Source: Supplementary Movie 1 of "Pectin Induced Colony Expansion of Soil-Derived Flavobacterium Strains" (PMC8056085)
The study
The authors place Flavobacterium, a gliding bacterium common on plant roots, on agar coated with plant-derived sugars and polysaccharides, and study colony spreading and growth by plate assays, live fluorescence imaging, proteomics and gene expression.

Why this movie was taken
To follow colonies over time at higher resolution than on plates. Flavobacterium johnsoniae expressing GFP (green, marks the bacteria; apparently the wild-type UW101 strain, though the movie has no caption) was seeded with a needle at the centre of wells of PY2 agar, a rich medium. Four labelled panels, left to right: No Sugars (water-coated control), Glucose, Pectin, M. Cellulose (microcrystalline cellulose); sugars were applied as 2% preparations. Imaging used a 40X objective on a 25 °C stage. The methods give one image every 2 h for 44 h; whether this file follows that exactly is unsure. Each panel has a small clock and a scale bar, whose values are not legible here.

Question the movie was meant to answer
Does the substance coating the agar affect how the colony spreads, its form and its fluorescence over time?

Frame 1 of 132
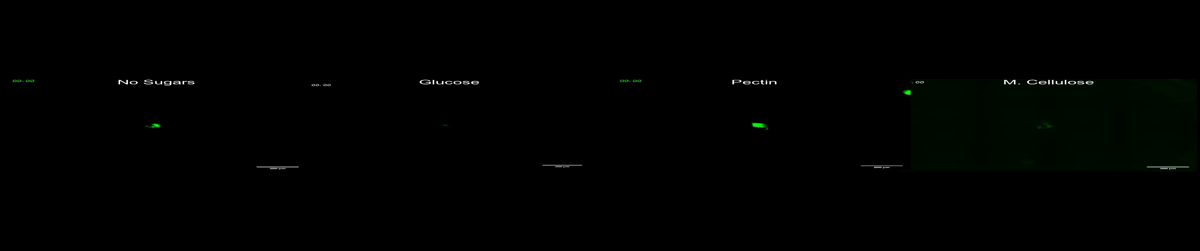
The bacteria are still confined to the spots where the needle left them, so this frame sets the starting state before any spreading can be judged. *Flavobacterium johnsoniae* is a rod without flagella that crawls over surfaces. Other work shows that a motor in its cell envelope, driven by the proton motive force, carries the adhesin SprB along the cell surface; when SprB grips the substrate, the cell glides. The type IX secretion system exports SprB and many polysaccharide-degrading enzymes, tying movement to foraging on plant material. A colony can therefore widen by growth, by gliding, or by both, and a coating could act as food, as a signal, or by changing wetness and grip.

GFP reports where bacteria are and, roughly, how much fluorescent biomass they hold. On the water control and pectin it marks small, compact, irregular patches, probably shaped by the needle; on glucose only a faint speck shows. That difference most likely reflects how many cells were delivered, since the coatings have had little time to act. On microcrystalline cellulose a small patch sits within a diffuse, tiled glow, more likely scatter, autofluorescence or display scaling than a lawn of cells, so faint spreading there will be harder to read.

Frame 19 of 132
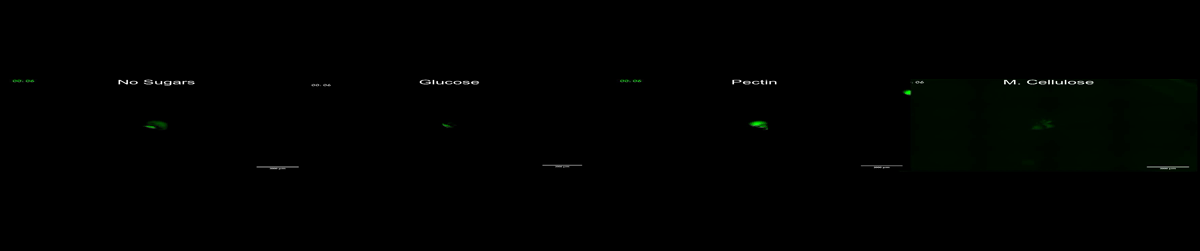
The bacteria have begun to colonise the agar around their inoculation spots, but as cohesive masses rather than fast-spreading films. Over roughly 6 h the water-control patch about triples its area, with most of the gain in the latest step, while its total GFP signal rises only by about a third. Its compact bright lobe dims as it broadens into a smooth sheet, so cells there are probably spreading into a thinner layer; the narrow tail beside it brightens in place. The pectin colony bulges along one long edge while its opposite edge and hooked tip barely move. The glucose speck gains about six-fold in signal from a very faint start, and the cellulose fragments extend to one side.

Slow early gain followed by faster widening fits cells leaving lag and dividing on PY2, with daughters pushing or gliding outward; single cells are not resolved, so the two cannot be separated. Other groups describe PY2 agar as nutrient-poor and use it to promote spreading (PMC7807042). One-sided growth probably reflects agar damaged by the needle or uneven wetness.

Water still has the largest area gain in absolute terms, but the unequal inocula prevent comparison between coatings.

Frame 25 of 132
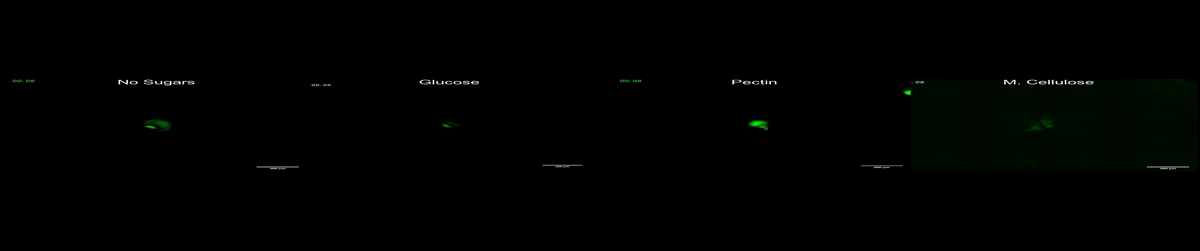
The water-control colony keeps advancing from its outer margin over a single 2 h step. Its arched edge and far end push onto fresh agar, while the bright strip stays put and its outer side barely moves. This strip is not the densest part of the inoculum: it grew from the dim, narrow tail of the first frame and has brightened in place, whereas the originally brightest lobe became the thin sheet. Cells in the strip may be packed in a needle cut and unable to spread. The sheet's area grows by about half and total GFP signal by somewhat more, so cells are probably dividing as they spread, unlike the first 6 h, when the lobe mainly thinned.

The bacteria have still not filled the dark furrow between strip and sheet. It may be the lip of a needle cut that rim cells do not readily cross, which would help explain the one-sided growth. The smooth, continuous front suggests cells moving outward as a packed group, although growth pressure alone could produce it.

On cellulose, the fragments look fuller and more joined, with a faint haze and a few specks beside them. Glucose cells nearly double their lit area from a faint start, and pectin gains about a third in signal. Unequal inocula still prevent attributing these differences to the coatings.

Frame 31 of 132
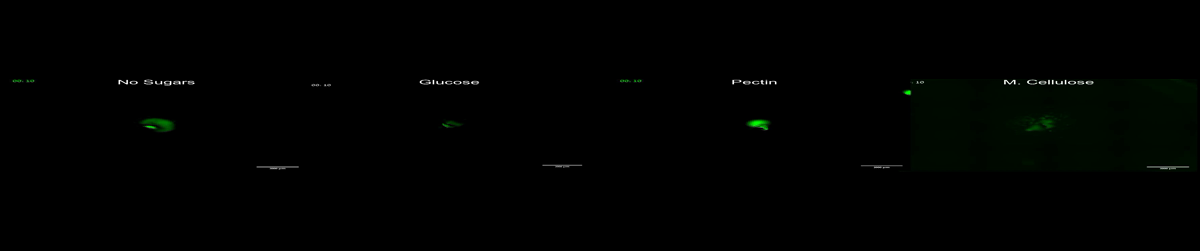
The cellulose bacteria are the first to break up, scattering small separate clumps around their fragments by about 10 h, after only a few faint specks at 8 h. Pushing by a packed colony cannot place detached clumps, so small groups have probably glided out, though cells left by the needle and only now bright enough to see remain possible.

The water-control bacteria meanwhile stay packed. They widen their sheet by roughly half in this 2 h step without visibly dimming it, so cell number is likely keeping pace with area. Division could supply that gain, so rapid gliding is not required, though cells may glide short distances at the rim. The front advances along the arched edge and at both ends, and one lobe curls past the end of the strip. The furrow stays dark, so cells seem to be going around this barrier rather than across it, which supports a needle cut or local dryness. The picture is squashed in one direction, so the front advances more evenly than its elongated outline suggests.

Glucose cells gain about as much in proportion as the water cells from a far fainter start, and pectin cells gain somewhat less; unequal inocula still hide any effect of the coatings.

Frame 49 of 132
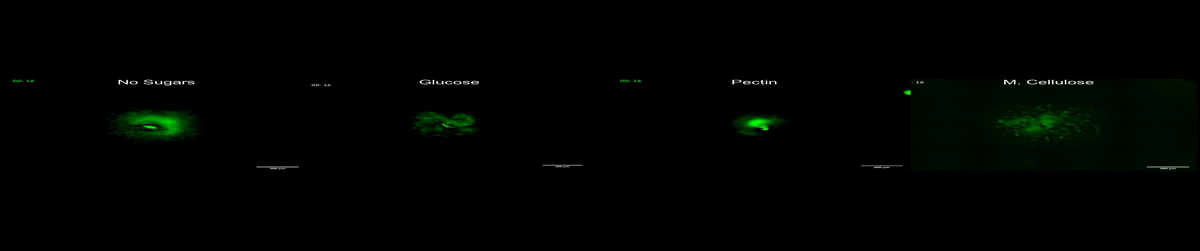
Between about 10 and 16 h the water bacteria switch from packed advance to dispersal, as the cellulose cells had already begun to do, so my earlier view that growth pressure might suffice for the control now looks too simple. On water, faint separate patches appear beyond the smooth front by 12 h, and the gaps then fill into a broad, ragged halo. Cells packed in a sheet cannot be pushed into detached patches, so small groups probably glide out, settle and divide. In other work on glucose-containing soft agar, an early growth-driven phase likewise gives way to a gliding-dependent one (PMC7807042). Stray cells left by the needle and only now bright enough to see remain an alternative. The sheet also brightens, so biomass keeps rising. The bacteria now surround the strip while most of the furrow stays dark, supporting a local barrier.

Glucose cells break out into a patchy, looping network despite their faint start, increasing their area about eleven-fold. Cellulose cells multiply their scattered clumps, many of which keep their places, perhaps as microcolonies around insoluble particles. Pectin cells keep a dense core and send a soft fringe from both ends and past one side, increasing area not quite four-fold against about six-fold on water, so they spread least here. Colony form now differs between coatings, though inoculum and needle damage still confound the cause.

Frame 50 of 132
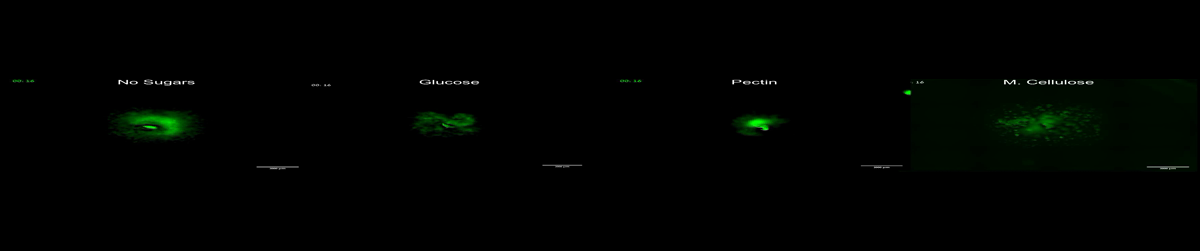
The bacteria show no real change here, and this says nothing about whether they paused: the clock still appears to read 16 h, so this is most likely the same time point held for another frame. The water-control halo, the looping glucose network and the dense pectin core with its thin fringe all match the previous frame.

On cellulose, the outermost clumps keep their places and spacing, with no new clumps on the bare agar beyond them. Their slight differences in brightness and outline are most likely video compression, so they should not be read as division or gliding. That sets a useful limit: comparably faint flicker at the cellulose margin later would not be evidence of spreading. Whether these clumps are microcolonies growing around insoluble particles, as I guessed, or groups that glided there remains open until the next time point.

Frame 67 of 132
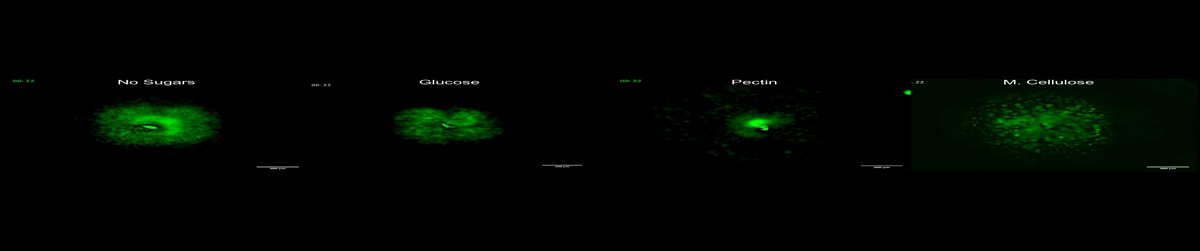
The pectin bacteria now disperse late but widely, so my earlier note that they spread least holds only for their dense mass. Between 16 and 22 h the core stays too bright to judge, while the haze just around it thickens more than three-fold. Faint detached patches appear near it by 18 h and then farther out, ending in a scattered ring roughly a quarter wider than the water colony. This outward order favours small groups gliding out, settling and dividing, since packed growth cannot push separated patches. Cells that spread earlier, too few to see, could also produce it as they multiply.

On water and glucose, the bacteria advance steadily while the ground behind the rim fills in, so division probably follows dispersal. Glucose cells merge their loops into a two-lobed sheet and narrow the gap with the control despite a faint start. The water furrow remains dark.

On cellulose, new clumps beyond the old margin exceed the flicker seen earlier, so spreading there is real. Many older clumps stay put, consistent with anchored microcolonies, perhaps on particles.

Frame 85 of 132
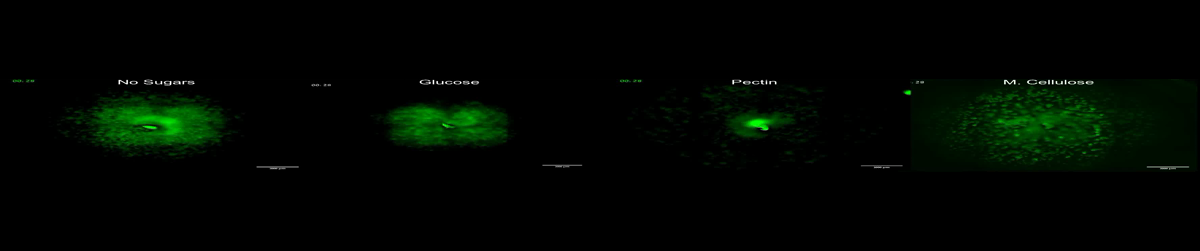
The pectin bacteria make the largest new claim on ground here. Their scattered patches, already wider than the water colony at 22 h, extend to about one and a half times its width by 24–26 h and then almost stop, keeping their places to 28 h. Fast gliding could carry groups out in that time, but cells that arrived earlier could also have become bright enough to see together. The rounded margin now lies near the edge of the imaged area, so the end of the agar may be what halts them.

On water and glucose, the bacteria advance first and fill in afterward. On glucose, thin arcs of GFP-marked cells appear just beyond the rim, hold their position while brightening, and the bare agar they enclose then fills. This fits small groups gliding out along curved tracks and then dividing, though later cells may also glide in; in other work, followers often reuse the paths of leading clusters (PMC7918930). On water, more detached patches appear beyond the margin. On cellulose, clumps spread outward past older ones that stay put and by 28 h span more ground than the water colony.

The straight glucose flank and abrupt dimming of pectin patches mark image-tile seams, not barriers; the two-lobed glucose shape I described earlier may partly be such an artefact.

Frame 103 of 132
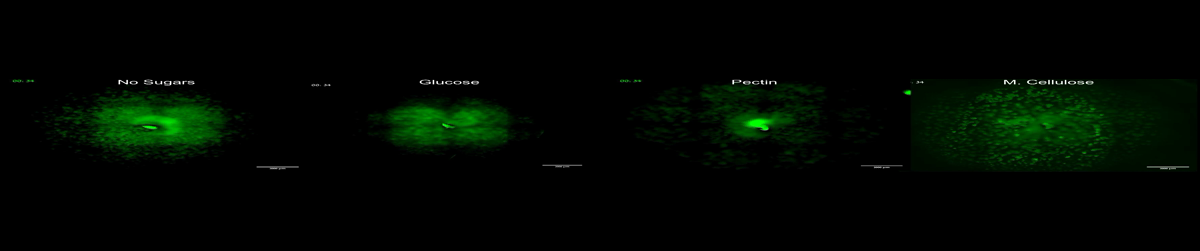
The bacteria are now thickening territory already reached more than they are claiming new ground, most clearly on pectin. Pectin's scattered patches change little until about 30 h, then their GFP signal rises two- to three-fold by 34 h while most keep their places, and the haze around the core becomes fuller. Settled groups dividing where they stopped would explain this, with pioneers having glided out earlier, though later arrivals could add to the signal. The delay suggests growth that resumed, perhaps once cells could use the pectin, but that is a guess. The core's apparent constancy, which I took as little change, is weak evidence because its GFP signal is saturated and could hide further growth.

On glucose, faint GFP-marked groups extend farther past the straight flanks, while the abrupt brightness step stays fixed, supporting a tile seam rather than a barrier. The water sheet's signal stays level, but its cells add detached patches at the margin and still leave the furrow dark.

On cellulose, the clumps stand out less from the signal between them, perhaps as cells fill the gaps, but the diffuse background makes this uncertain.

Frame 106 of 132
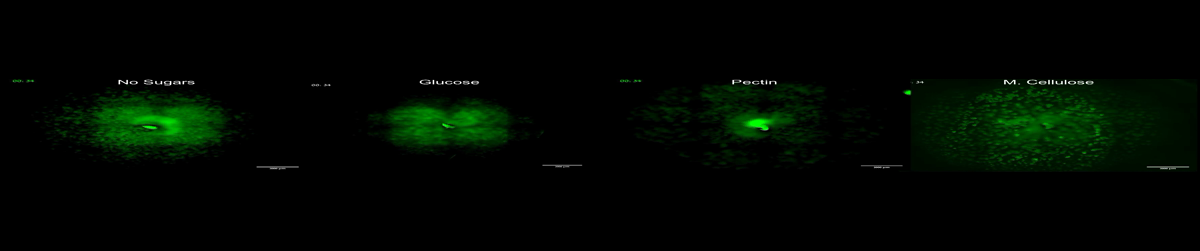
The bacteria show no real change here, and this does not mean they have stopped: the clock still appears to read 34 h, so this is most likely the same time point held, as at 16 h. The GFP-marked groups keep their places on all four coatings. Even the faintest outlying clumps on cellulose hold the same spacing; their slight softening is probably compression, not cells dispersing or losing GFP.

The held image does show how differently the populations are arranged by 34 h. Water and glucose bacteria form broad, nearly continuous sheets. Pectin bacteria form a dense core amid faint, patchy groups that together already cover about as much ground as the water colony, and cellulose bacteria form many clumps that become fainter outward. That gradient would fit outer groups having settled later and divided fewer times, but uneven tile brightness could also produce it. Whether the margins are still advancing has to wait for the next time point.

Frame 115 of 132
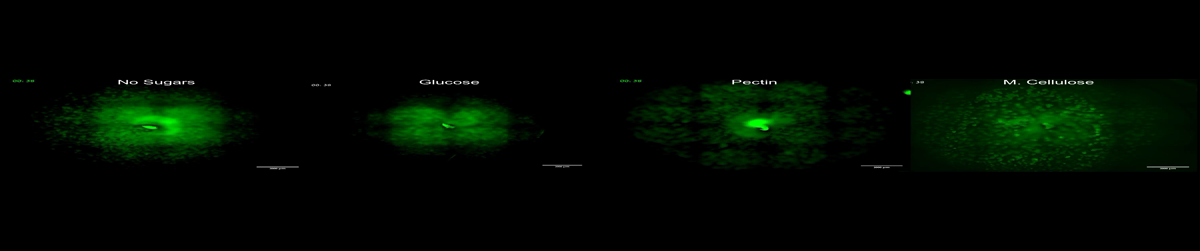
The bacteria are still gaining biomass between 34 and 38 h, mostly by filling in ground they already hold, and again most clearly on pectin. There, the GFP signal of the groups around the core roughly doubles over the two 2 h steps, and most keep their places, as expected if settled cells divide where they stopped. The patches now run together into a broad, mottled mat. The dark gaps that cross it form a regular grid with the same spacing as the dark seams over empty agar on cellulose, so they are edges of image tiles, not ground the bacteria avoided.

On water, the sheet brightens by about a fifth after staying level for roughly ten hours, and on glucose by only a little. Their margins move slowly, so spreading is well below the earlier dispersal. Nutrient depletion or drying agar could contribute; neither is measured here. The water furrow brightens somewhat but stays darker than the sheet around it.

On cellulose, clumps again stand out less from the signal between them, which rises. Cells filling the gaps would explain this, but softer focus or scattered light could too.

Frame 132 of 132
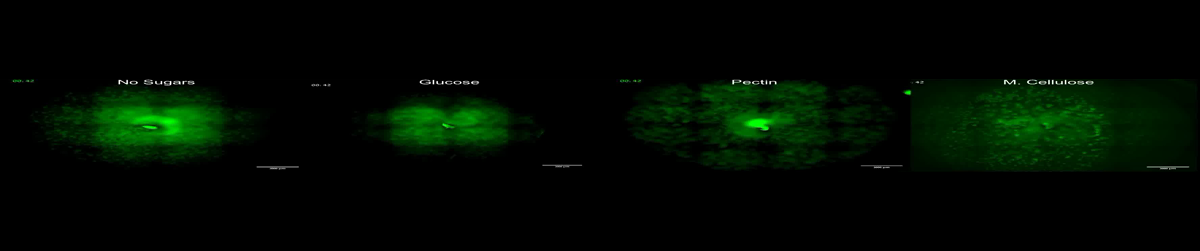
The bacteria end the movie, at about 42 h, still adding biomass where they have already settled, most strongly on pectin. Between 38 and 42 h the GFP signal there rises by about a third near the core and by about three-quarters in the outermost groups, which keep their places. Growth in place by cells that reached the rim earlier explains this best; the rounded margin itself hardly moves, perhaps because the bacteria are near the edge of the agar. Water cells brighten a little and creep outward, and the glucose margin is nearly still; nutrient limitation or drying is my guess. The furrow on water stays darker than the sheet but has been brightening, so some cells may have entered it, or light may spread in from their neighbours.

On cellulose, the sudden blurring in the last frame is compression, since the clock holds at 42 h. Before that the clumps keep their places and change little in contrast, while the faint outer signal rises.

Final form differs by coating: broad sheets on water and glucose, a bright core within the widest mottled mat on pectin, and clumps within a diffuse signal on cellulose. With one colony each, unequal inocula and tile seams, the movie cannot show that the coatings caused this, or whether SprB or secreted enzymes contributed.

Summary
*Flavobacterium johnsoniae* can occupy agar by dividing and by gliding. In other work, gliding depends on the adhesin SprB, which the type IX secretion system exports. Here GFP reports only where the cells are and roughly how much fluorescent biomass they hold.

Until about 10 h (frames 1–31) the water, glucose and pectin bacteria stayed in packed masses, and the water colony widened behind a smooth front. Cellulose cells were the first to scatter separate clumps, at about 8–10 h. Between 10 and 16 h (frames 31–49) detached patches appeared beyond the water sheet and glucose cells formed a looping network. Pectin cells followed from about 18 h, and by 24–26 h their scattered groups spanned about one and a half times the width of the water colony.

The likely sequence is that small groups glided out, settled and divided, because patches often kept their places while brightening and gaps filled behind the margins. After about 30 h most gain was filling in. It was strongest on pectin, whose outer groups brightened several-fold and merged into a mottled mat by 42 h (frame 132). The glucose margin nearly stopped and the water margin crept, perhaps through nutrient depletion or drying.

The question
Partly. Spreading, form and fluorescence all differ between panels. Water and glucose cells form broad sheets. Pectin cells form a bright core within a wide field of patches that becomes nearly continuous, and cellulose cells form many clumps. By 28 h (frame 85) pectin and cellulose groups both span more ground than the water colony, although pectin cells dispersed last. At 42 h pectin's lit area is about a quarter larger than water's and twice that of glucose. Glucose's smaller colony agrees with other work in which sugars, including glucose, suppress spreading on 1% PY2 agar (PMC7807042).

The movie cannot show that the coatings caused this. Each has one colony, and frame 1 shows unequal inocula, with glucose barely visible. Needle damage, tile seams, a saturated pectin core, cellulose's diffuse background and the edge of the imaged area further limit comparison, especially of brightness.

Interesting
1. Water cells changed from packed advance to detached patches between 10 and 16 h. This could be a density- or nutrient-triggered switch to group gliding. I am moderately sure of the change but unsure of the trigger; stray needle-deposited cells could also contribute. Test: image every few minutes at several starting densities, comparing wild type with a non-gliding mutant.

2. Pectin cells spread out as faint, distant groups, changed little until about 30 h, then brightened strongly in place. Cells may scout first and multiply once they can digest the pectin. The timing is clear, its cause speculative. Test: replicate equal inocula, map labelled pectin, and compare motility and pectinase reporters in core and outer cells over time.

3. Many cellulose clumps stayed put as others appeared beyond them, and the water furrow stayed darker than its surroundings while slowly brightening. Local surface structure may trap or hinder cells: particles in the first case, a needle cut in the second. Confidence is low to moderate. Test: image particles and agar relief alongside GFP, use inert beads, and inoculate by droplet without touching the agar.

